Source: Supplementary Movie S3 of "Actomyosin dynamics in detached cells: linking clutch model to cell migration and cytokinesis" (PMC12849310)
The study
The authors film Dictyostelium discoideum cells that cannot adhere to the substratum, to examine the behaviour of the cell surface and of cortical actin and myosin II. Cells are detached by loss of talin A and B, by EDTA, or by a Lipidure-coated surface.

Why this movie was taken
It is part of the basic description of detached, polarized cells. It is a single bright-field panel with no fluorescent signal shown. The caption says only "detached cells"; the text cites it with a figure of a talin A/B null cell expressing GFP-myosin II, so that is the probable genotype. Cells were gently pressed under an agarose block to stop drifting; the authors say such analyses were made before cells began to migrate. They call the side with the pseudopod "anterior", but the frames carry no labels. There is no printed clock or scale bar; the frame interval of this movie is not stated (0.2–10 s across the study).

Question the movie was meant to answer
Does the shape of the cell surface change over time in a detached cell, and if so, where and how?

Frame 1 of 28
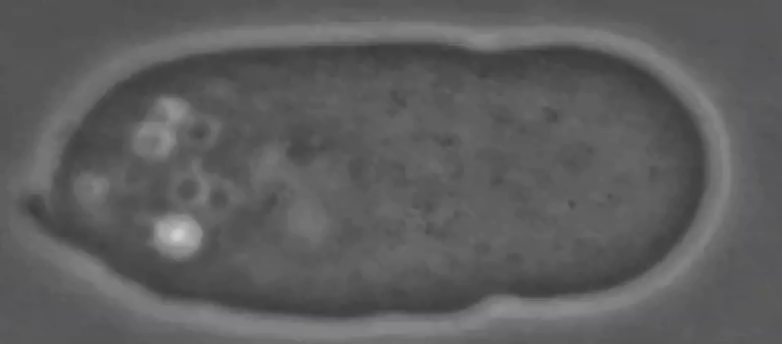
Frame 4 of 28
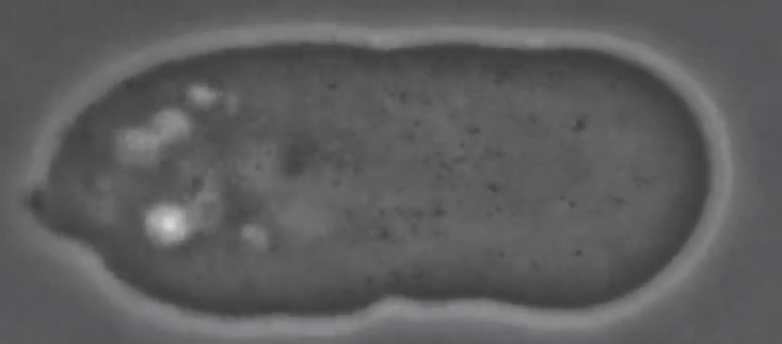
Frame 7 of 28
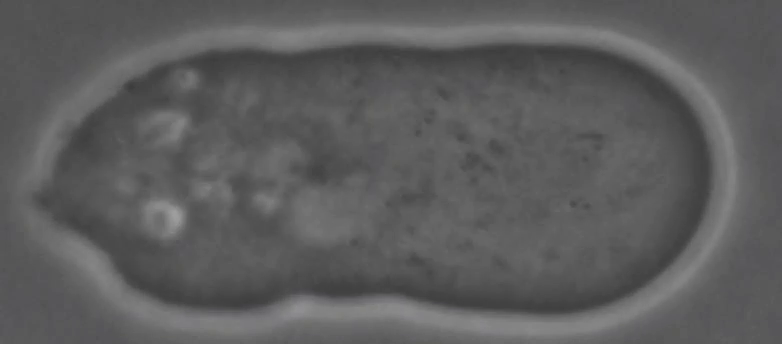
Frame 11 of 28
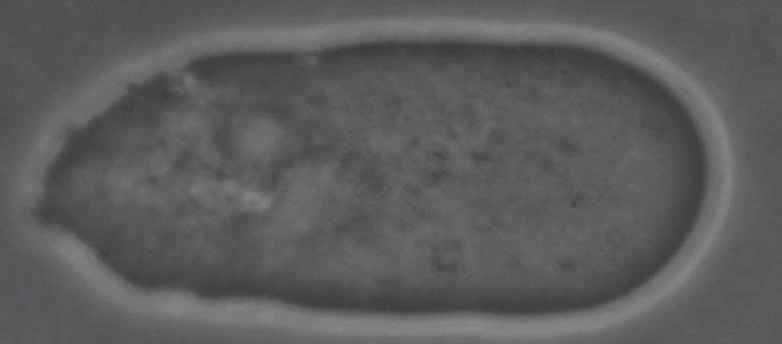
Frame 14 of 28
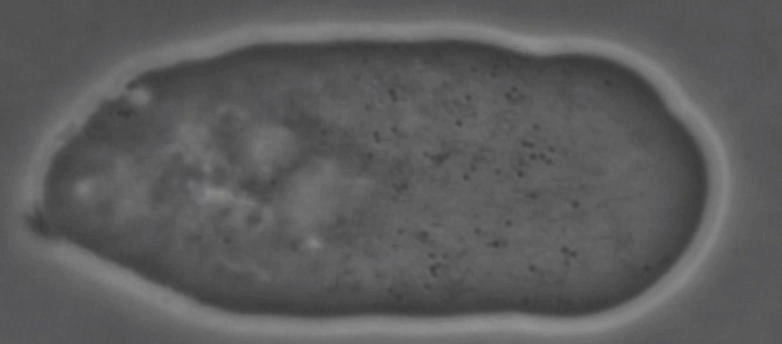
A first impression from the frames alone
Furrows seem to come in doublets, with rounds repeating roughly every 11-15 frames. Frames: each round looks like a leading dent followed by a second one. By eye, the spacing on the more furrowed flank is about 17-21% of cell length (frames 7, 14-19, 27-28); on the other flank in round one it is nearer 14%. Leading dents pass the same body level at about frames 1, 15-16 and 27. At the usual pace, the second dent trails by about four frames. The notes call initiation irregular, but this pattern suggests two time scales: a short one within a doublet and a longer one between rounds. Inference: an excitable or relaxation process at the front, such as cortex assembly or pressure rising and falling, could set both. With only three rounds, the last incomplete, chance is a real alternative.

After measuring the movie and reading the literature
Surface dents form irregular trains, not pairs
In one non-adherent amoeba, dents that travel backwards along the surface follow one another in a loose series, and on the better-measured side the apparent pairs and longer rounds come from overlooking shallower dents in between.

The cause of the dents is not settled here, and the whole count is about ten dents in one cell. Within that limit, the first reader's dents are real but the pairs and rounds are not supported.

A polarized Dictyostelium cell that cannot grip its substrate sends dents from its front shoulders to its tail. I traced the outline in all 28 frames, mapped curvature along both flanks, and averaged along the wave speed so each dent became one arrival time. The dents travel backwards at about 34 pixels per frame on both flanks, and the reader's local spacings are right.

On the top flank, dents arrive at frames 4.0, 8.8, 14.9, 19.0, 23.4 and about 30-31, the last cut off by the end of the movie. The supposed second doublet is a run of three, since a shallower dent runs four frames ahead. The 'leading dents' at frames 1, 15-16 and 27 are the first, fourth and sixth of the series. Gaps do not alternate between short and long: 74-99% of random sequences look at least as paired. The bottom flank is the best case for the reader, with four dents that look like two pairs, but random onsets with a minimum gap do as well 21% of the time, and one of the four is barely above noise. A second contour gives the same times, and planted doublets are recovered as doublets. In movie S4, eight waves per flank of another cell show no pairing.

Nor is the train shown to be regular. The top repeats at about 26 s, taking 6 s per frame from Fig. 1C, which shows this cell. Once a minimum gap is allowed, random onsets are nearly as good (P about 0.06 top, not significant bottom). The flanks are neither locked nor strictly alternating.

The simplest cause is that each protrusion leaves a notch carried back by cortical flow. My direct test, rim advance around seven dent births, gave no support. The idea rests on published pseudopod timing, about one per 15 s with mutual inhibition, and on the 2012 paper that described backward curvature waves in non-adherent cells, nine in 2.4 minutes on one cell.

The source paper prints the wave kymograph of this cell but does not analyse intervals; all five figures were opened. What remains is known behaviour. Longer recordings of many cells would be needed to ask whether dents come in bouts.

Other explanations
1. True doublets with a slower excitable round (about 0.06). For: bottom 2 + 2, not significant. Against: top run of three; top and S4 gaps show no alternation; planted doublets in real noise are recovered as doublets, and a train with weak intermediates as a train. Excitability itself: no actin or myosin signal at the front was measured.
2. Random onsets with a minimum gap (about 0.4, and itself a kind of irregular train, so it overlaps the best explanation). Top major dents: CV 0.18, P 0.007 with no dead time, 0.02 with 1.5 frames, 0.06 with 2.4. Bottom: CV 0.42, P 0.14-0.67. Regularity is not established.
3. Focus or contour artefact (under 0.05). Focus changes at about frames 15-16 and can alter apparent depth; a separate halo trace gives the same times within 1 frame.
4. Rhythm created by smoothing (about 0.05). Smoothing from 2 to 12 px leaves arrival times unchanged.
5. Whole-cell pressure cycle denting both flanks together (about 0.05). No cross-flank locking (fraction 0.78 of shifts at least as good), which also speaks against strict left-right alternation.

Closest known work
PMC3305346 (Cell Shape Dynamics: From Waves to Migration; opened), nearest. Same: backward curvature waves in non-adherent Dictyostelium at about 36 um/min, with curvature kymographs; a cell over a cliff edge showed 9 waves in 2.4 min (about 16 s per wave, my arithmetic). Differs: waves tend to alternate sides, which I did not find; no doublets; not talin-null under agarose.
PMC3212573 (opened). Same: pseudopods become side-bumps that move to the rear in suspended cells; about 4 pseudopods/min. Differs: no timing of bumps in pairs or rounds in the passages read.
PMC2668753 (opened): mean pseudopod interval 15.3 s, non-random timing; no surface waves.
PMC7725310 (opened): first pseudopod start is stochastic, the second inhibited.
PMC3310873 (abstract opening only): excitable cortex and memory model.
Left as new: only a per-flank interval list for one talin-null cell, of little weight.

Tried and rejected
Pairing test: negative on top and in S4, not significant on bottom. Protrusion at the rim before dent birth: no support, which weakens my own mechanism. Cross-flank locking or alternation: absent. Interval regularity: significant only on the top and only with a short or no minimum gap. Smoothing and edge definition as cause: rejected. Planted doublets recovered; five weak bumps found to be within noise and dropped. Drift: tip moves about 18 px over the movie. The 30.0 peak was an edge effect of the averaging and is now given as about 30-31. S1 stack failed. Not run: myosin II at the dents in S2. Cannot be run here: onset statistics over many cells and front actin imaging.

